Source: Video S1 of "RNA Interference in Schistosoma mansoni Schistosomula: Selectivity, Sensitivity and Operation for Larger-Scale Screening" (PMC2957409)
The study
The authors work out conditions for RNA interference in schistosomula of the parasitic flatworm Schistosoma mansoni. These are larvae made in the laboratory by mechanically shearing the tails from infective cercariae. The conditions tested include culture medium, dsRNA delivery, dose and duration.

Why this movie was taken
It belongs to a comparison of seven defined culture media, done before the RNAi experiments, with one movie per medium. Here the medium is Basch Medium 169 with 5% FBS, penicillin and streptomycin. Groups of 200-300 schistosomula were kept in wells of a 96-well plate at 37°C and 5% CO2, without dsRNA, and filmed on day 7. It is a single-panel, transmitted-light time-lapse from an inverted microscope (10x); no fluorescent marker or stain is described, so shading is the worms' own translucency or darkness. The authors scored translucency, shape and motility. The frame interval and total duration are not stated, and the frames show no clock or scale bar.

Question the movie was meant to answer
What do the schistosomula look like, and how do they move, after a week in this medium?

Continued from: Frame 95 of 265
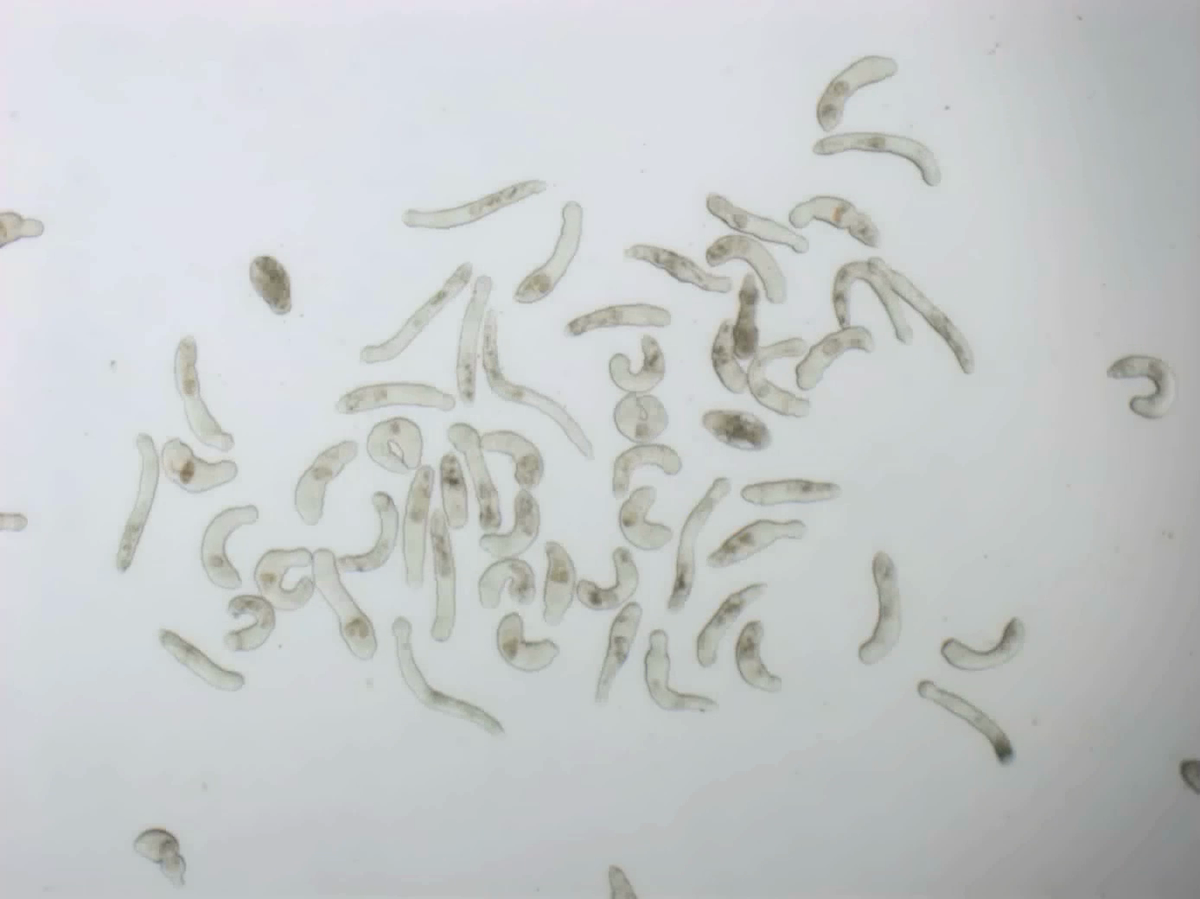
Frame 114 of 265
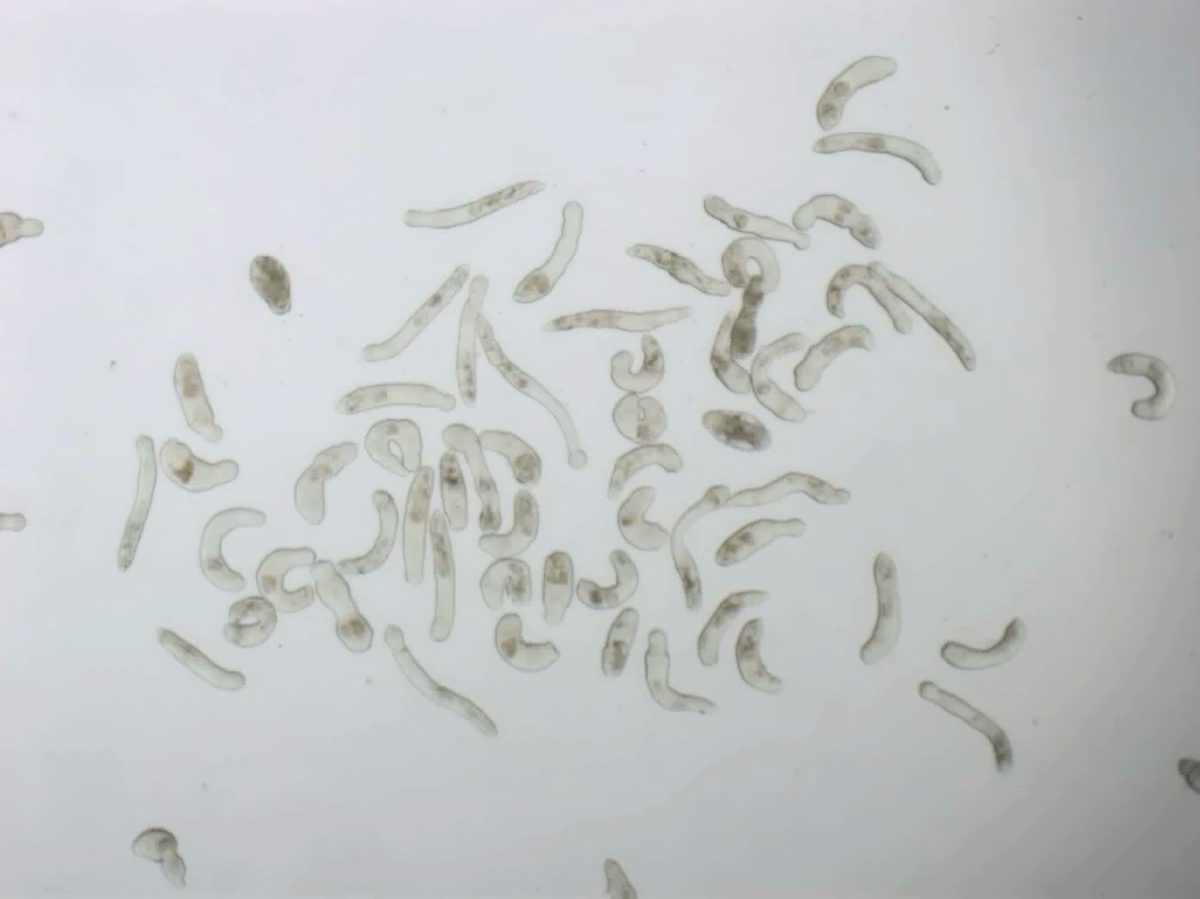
The larvae keep alternating extension with contraction, and some responses now come quickly. Late in the interval, the worm just above the C-shaped column, which had barely changed, thins and stretches at both ends, probably by circular squeezing. Right of the column, another lengthens until its tip meets a neighbour that is itself bowing into an arc; whether they sense that contact is unclear.

Longitudinal contraction dominates elsewhere. A larva at the left margin shortens late into a stout spindle, and two small worms below the bundle also become compact. The slender worm above the bundle loses its kink while its fine tip rounds into a small knob, probably as the local squeeze relaxes. The arched larva above the constricted body, which had held its arch until now, closes quickly into a ring around that body's tip by mid-interval, a strong one-sided flexion.

The lower-right worm's dark end lengthens and pales late, strengthening the case for folding or tilting over damage. The opaque ovals stay still. The constricted body only tilts slightly as the ring closes over its tip, so it is probably pushed rather than moving itself.

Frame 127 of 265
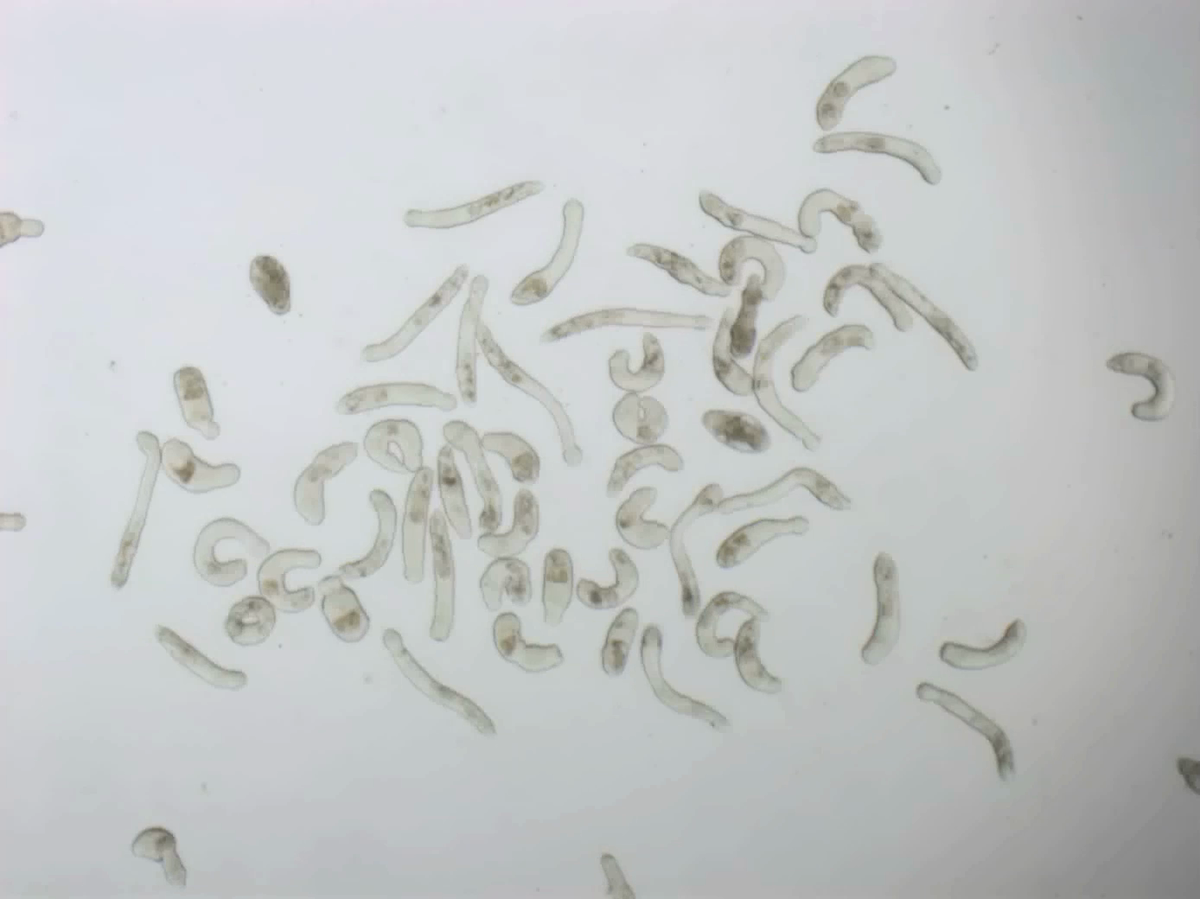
Longitudinal contraction is strongest at the left of the group. There, a club-shaped larva draws its pale half in early and becomes a stout barrel with only a small knob projecting, and the spindle-shaped worm above it thickens the same way. In both, the knob stays narrow while the trunk swells, so contraction probably differs along the body. Between them, the slender worm at the margin does the opposite, lengthening and tipping its upper end over.

Extension also continues elsewhere. The worm above the C-shaped column stretches until its pale tip nears the constricted body, and the curved larva to the right of that body pushes its lower end outward by mid-interval, probably by circular squeezing. A small L-shaped worm below the bundle, not the earlier L, smooths into a long arc.

Bending is fastest late on, when an arc right of the lower group hooks tightly over its neighbour. The ring above the constricted body reopens into an arch, another reversible posture. The opaque ovals and constricted body show no movement of their own.

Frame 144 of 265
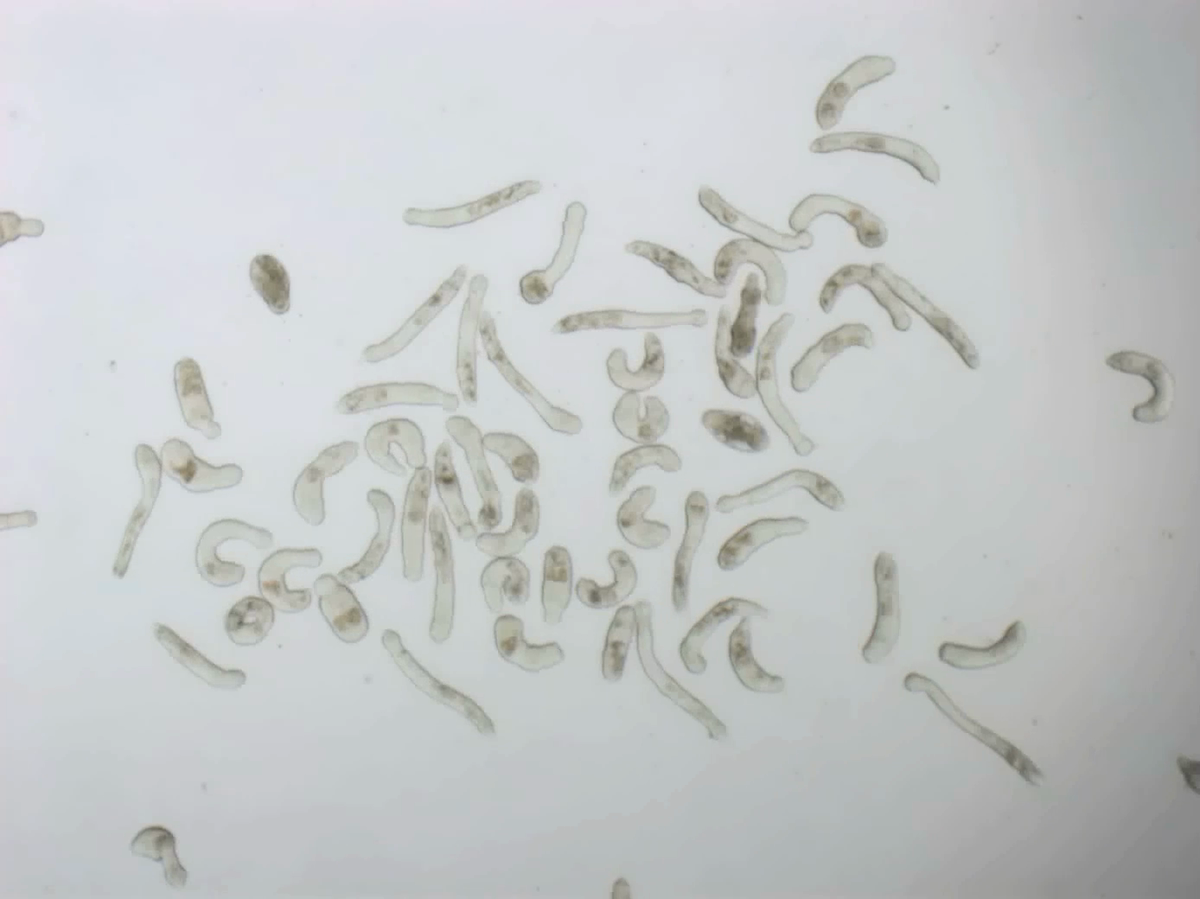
Longitudinal contraction now reverses much of the recent stretching. The long worm right of the C-shaped column shortens, straightens its hooked tip and breaks contact with its neighbour by mid-interval. Both then stay apart, so the contact was temporary and not an attachment. The worm above the column withdraws the pale tip it had sent toward the constricted body, and the slender worm above the bundle steadily draws in its fine lower end and thickens. The slender worm at the left margin also becomes shorter and stouter.

Other larvae release bends or extend. The one tightly hooked over its neighbour at the lower right of the group opens into an arch, probably as one flank relaxes. A worm at the group's lower edge lengthens upward, and late on the lower-right larva straightens and stretches, its once knobbed dark end now tapering. That end is clearly pliant, which argues further against fixed damage.

The opaque ovals and constricted body still do not move.

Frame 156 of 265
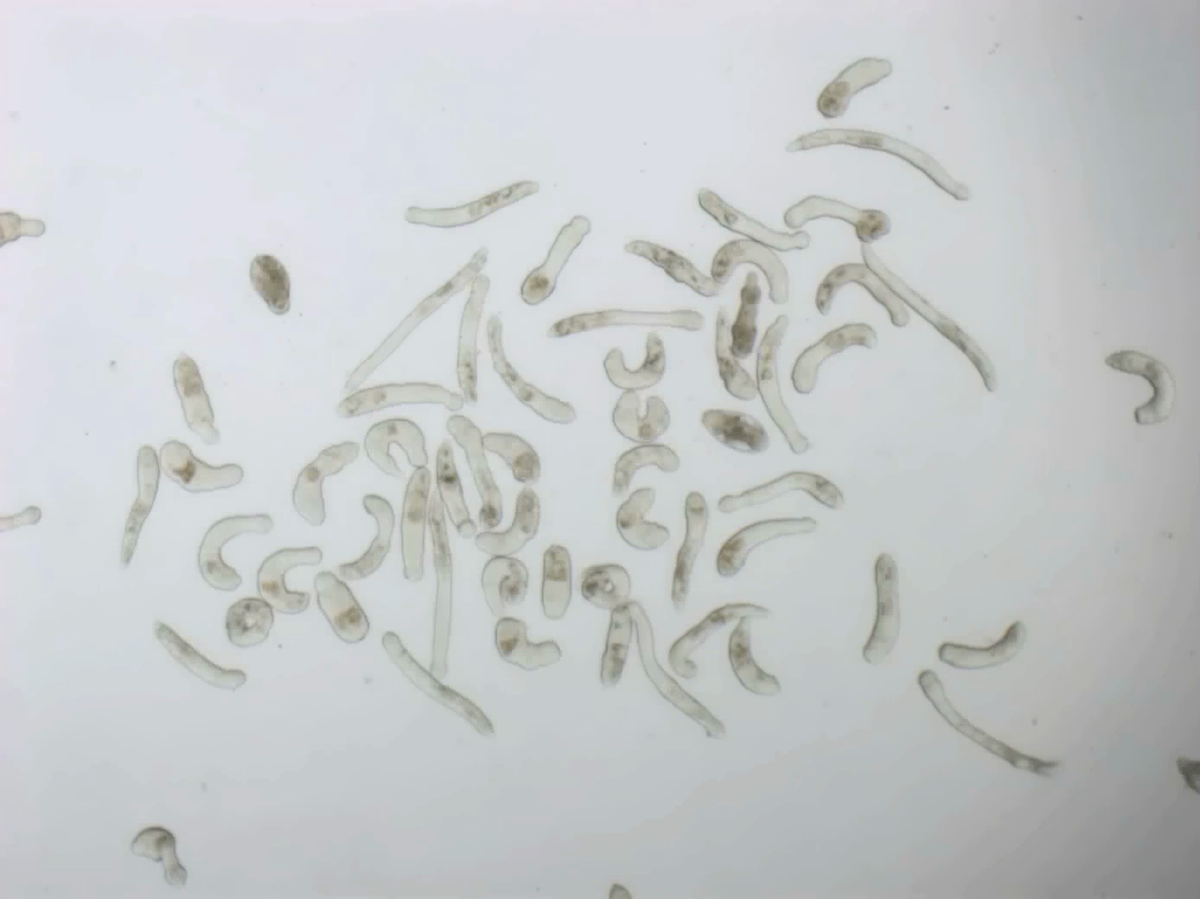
Extension now dominates: several larvae lengthen and thin, as expected from circular squeezing, but each at its own time. The left of two slanting worms above the central bundle stretches fastest, growing by about a third and reaching at both ends by mid-interval, while a long worm in the bundle pushes its pale lower part downward. A larva near the top right lengthens over the first half. The straight crossing larva extends only late, one end narrowing to a fine tip beside its arched partner, which changes little.

The worm at the far lower right shifts outward with little change in length, its rounded end drawing in as the opposite end advances, each by less than a tenth of the body. Its neighbour stays put, so this may be a small crawling step, although the dark end also swings and so small a shift is weak evidence of travel.

Bending continues too: a small C-shaped worm right of the bundle closes into a ring late on. The uppermost larva's dark contents gather at one end, probably through local contraction or folding. The opaque ovals and constricted body remain still.

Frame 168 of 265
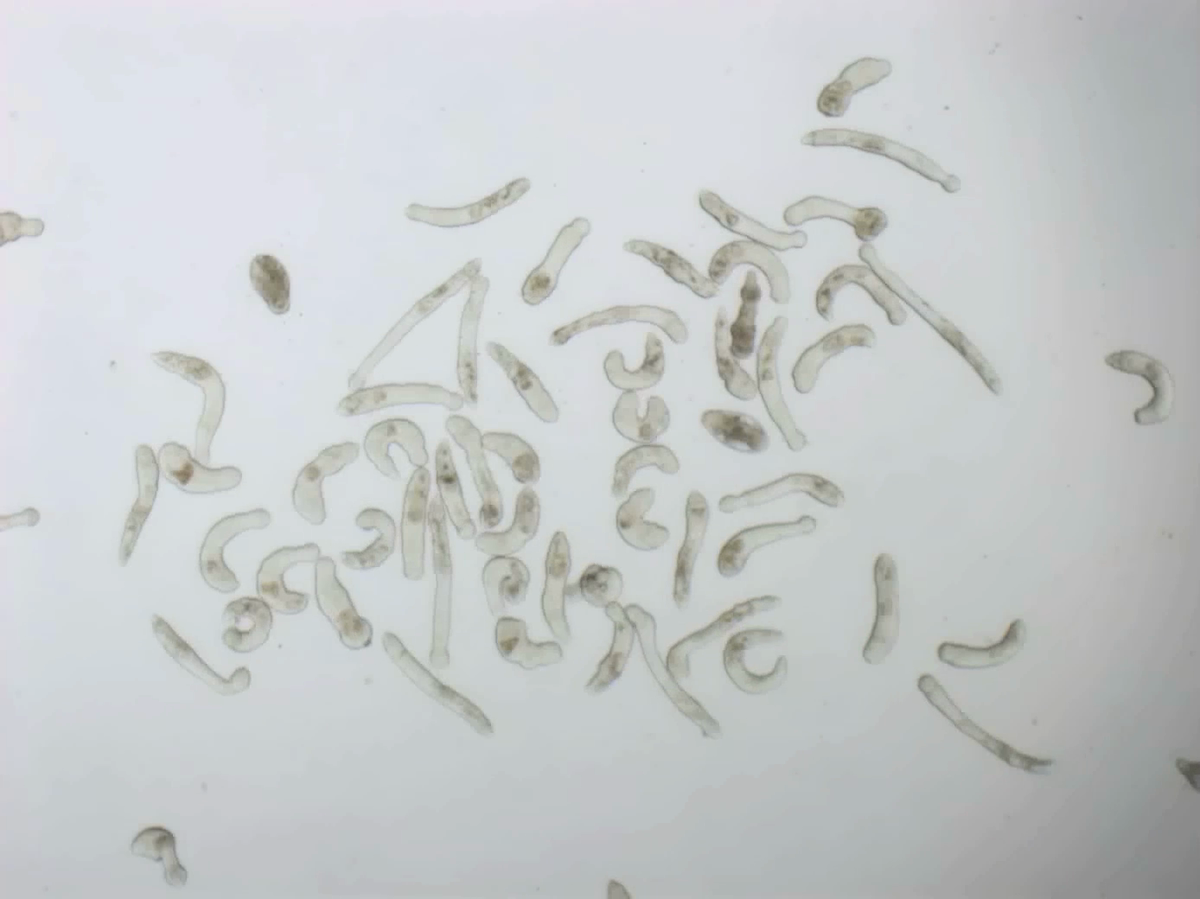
The larvae switch phase again, and the barrel shapes seen earlier prove to be held contraction rather than damage. The stout spindle-shaped worm at the left margin thins and lengthens quickly by mid-interval, its pale end reaching the larva just below it. It also bends into a hook that then deepens, so circular squeezing probably combines with one-sided longitudinal contraction. Two other barrels, one on each side of the central bundle, also lengthen and taper, mostly later.

The right-hand slanting worm above the bundle, which had already been drawing in, now shortens by about a quarter to a compact spindle with its dark contents gathered centrally, as expected from longitudinal contraction. Its left-hand neighbour, which had just stretched, stays long. The recently lengthened worm near the top right also shortens.

Bending runs alongside: an arc left of the bundle curls into a tight C early, the straight worm above the C-shaped column gradually arches, and a larva at the group's lower right curls almost into a ring. The opaque ovals and constricted body still show no clear movement.

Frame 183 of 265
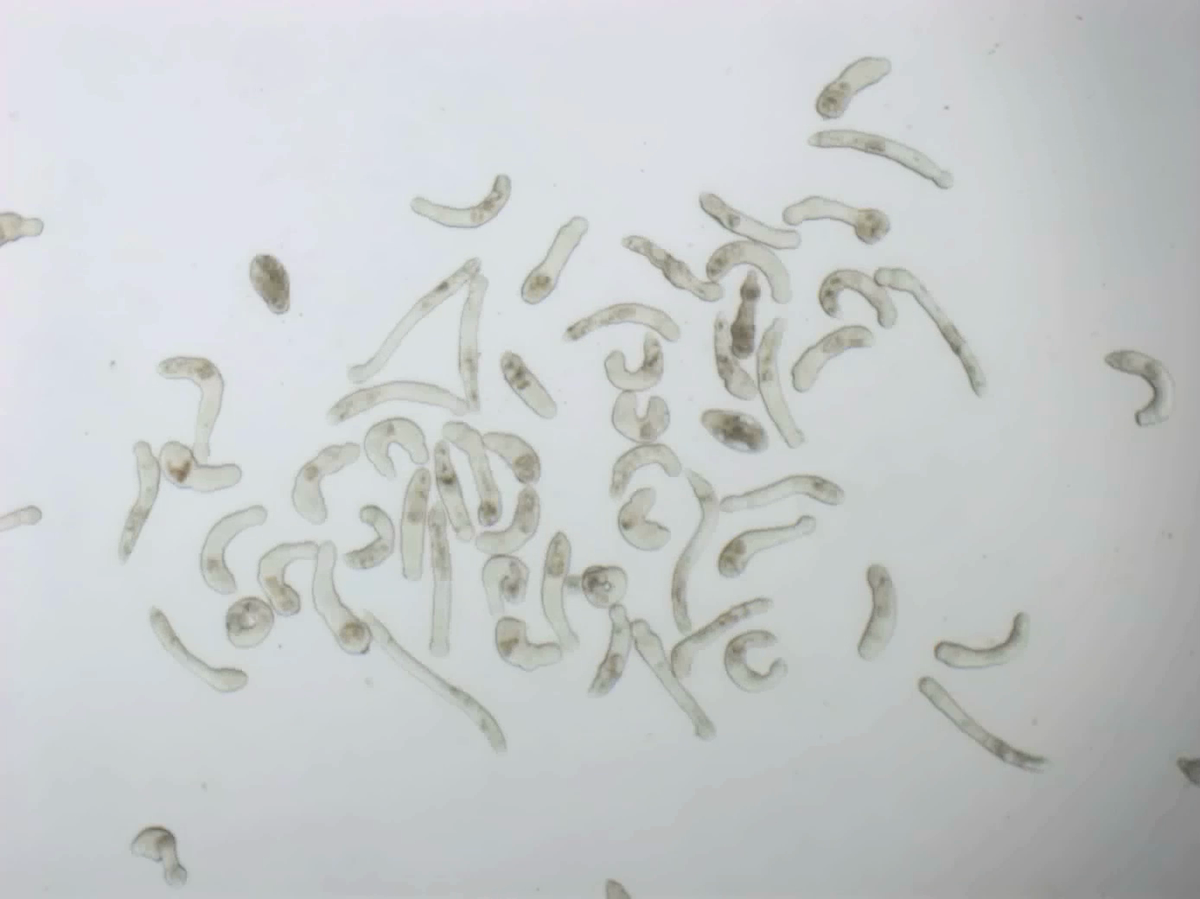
One larva now repeats a full stretch cycle, which suggests that its muscles are not tiring. The worm right of the C-shaped column, which earlier shortened and broke contact with a neighbour, holds still at first. It then thins and extends at both ends from mid-interval, probably by circular squeezing, and curves so that its narrowed upper part again lies beside that neighbour. The worm at the group's lower edge also lengthens late, its upper end narrowing as the lower end pushes outward.

Longitudinal contraction shows elsewhere. The long straight worm at the upper right changes little until late, then quickly draws in and bends its upper end over. The slanting worm above the bundle becomes stouter still.

Bending changes locally: the worm at the upper left of the group flexes one end early, while the hooked larva at the lower left unfolds its tip.

The opaque ovals and constricted body remain still while their neighbours move.

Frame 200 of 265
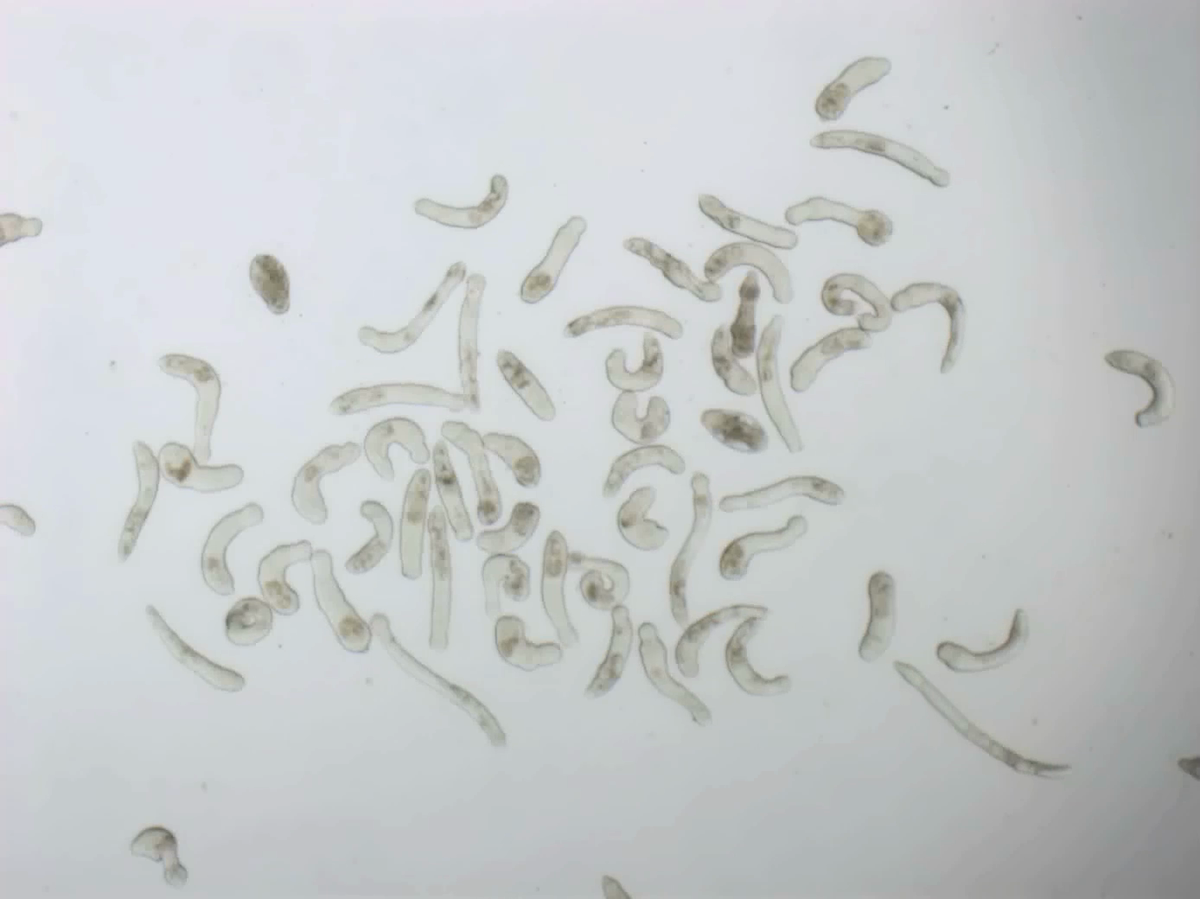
The larvae keep alternating extension, shortening and bending. The long, straight worm at the upper right first bows, then hooks steadily into a shorter arch, probably as longitudinal fibres contract more on one flank. Its C-shaped neighbour follows late, curling its free end inward. The two lie close together, but the delay does not show that one triggered the other. Above the bundle, the slanting long worm whose tip met a neighbour's draws that end back, shortens and turns its other end outward.

The lower-right worm does the opposite. It changes little at first, then stretches at both ends into fine tips, as expected from circular squeezing without firm anchorage.

The worm right of the C-shaped column blunts and pulls back its narrowed tip, moving away from its neighbour again, so this second encounter was also temporary. At the group's lower right, the near-ring opens into an arc, while the worm beside it arches late.

The opaque ovals and constricted body remain still.

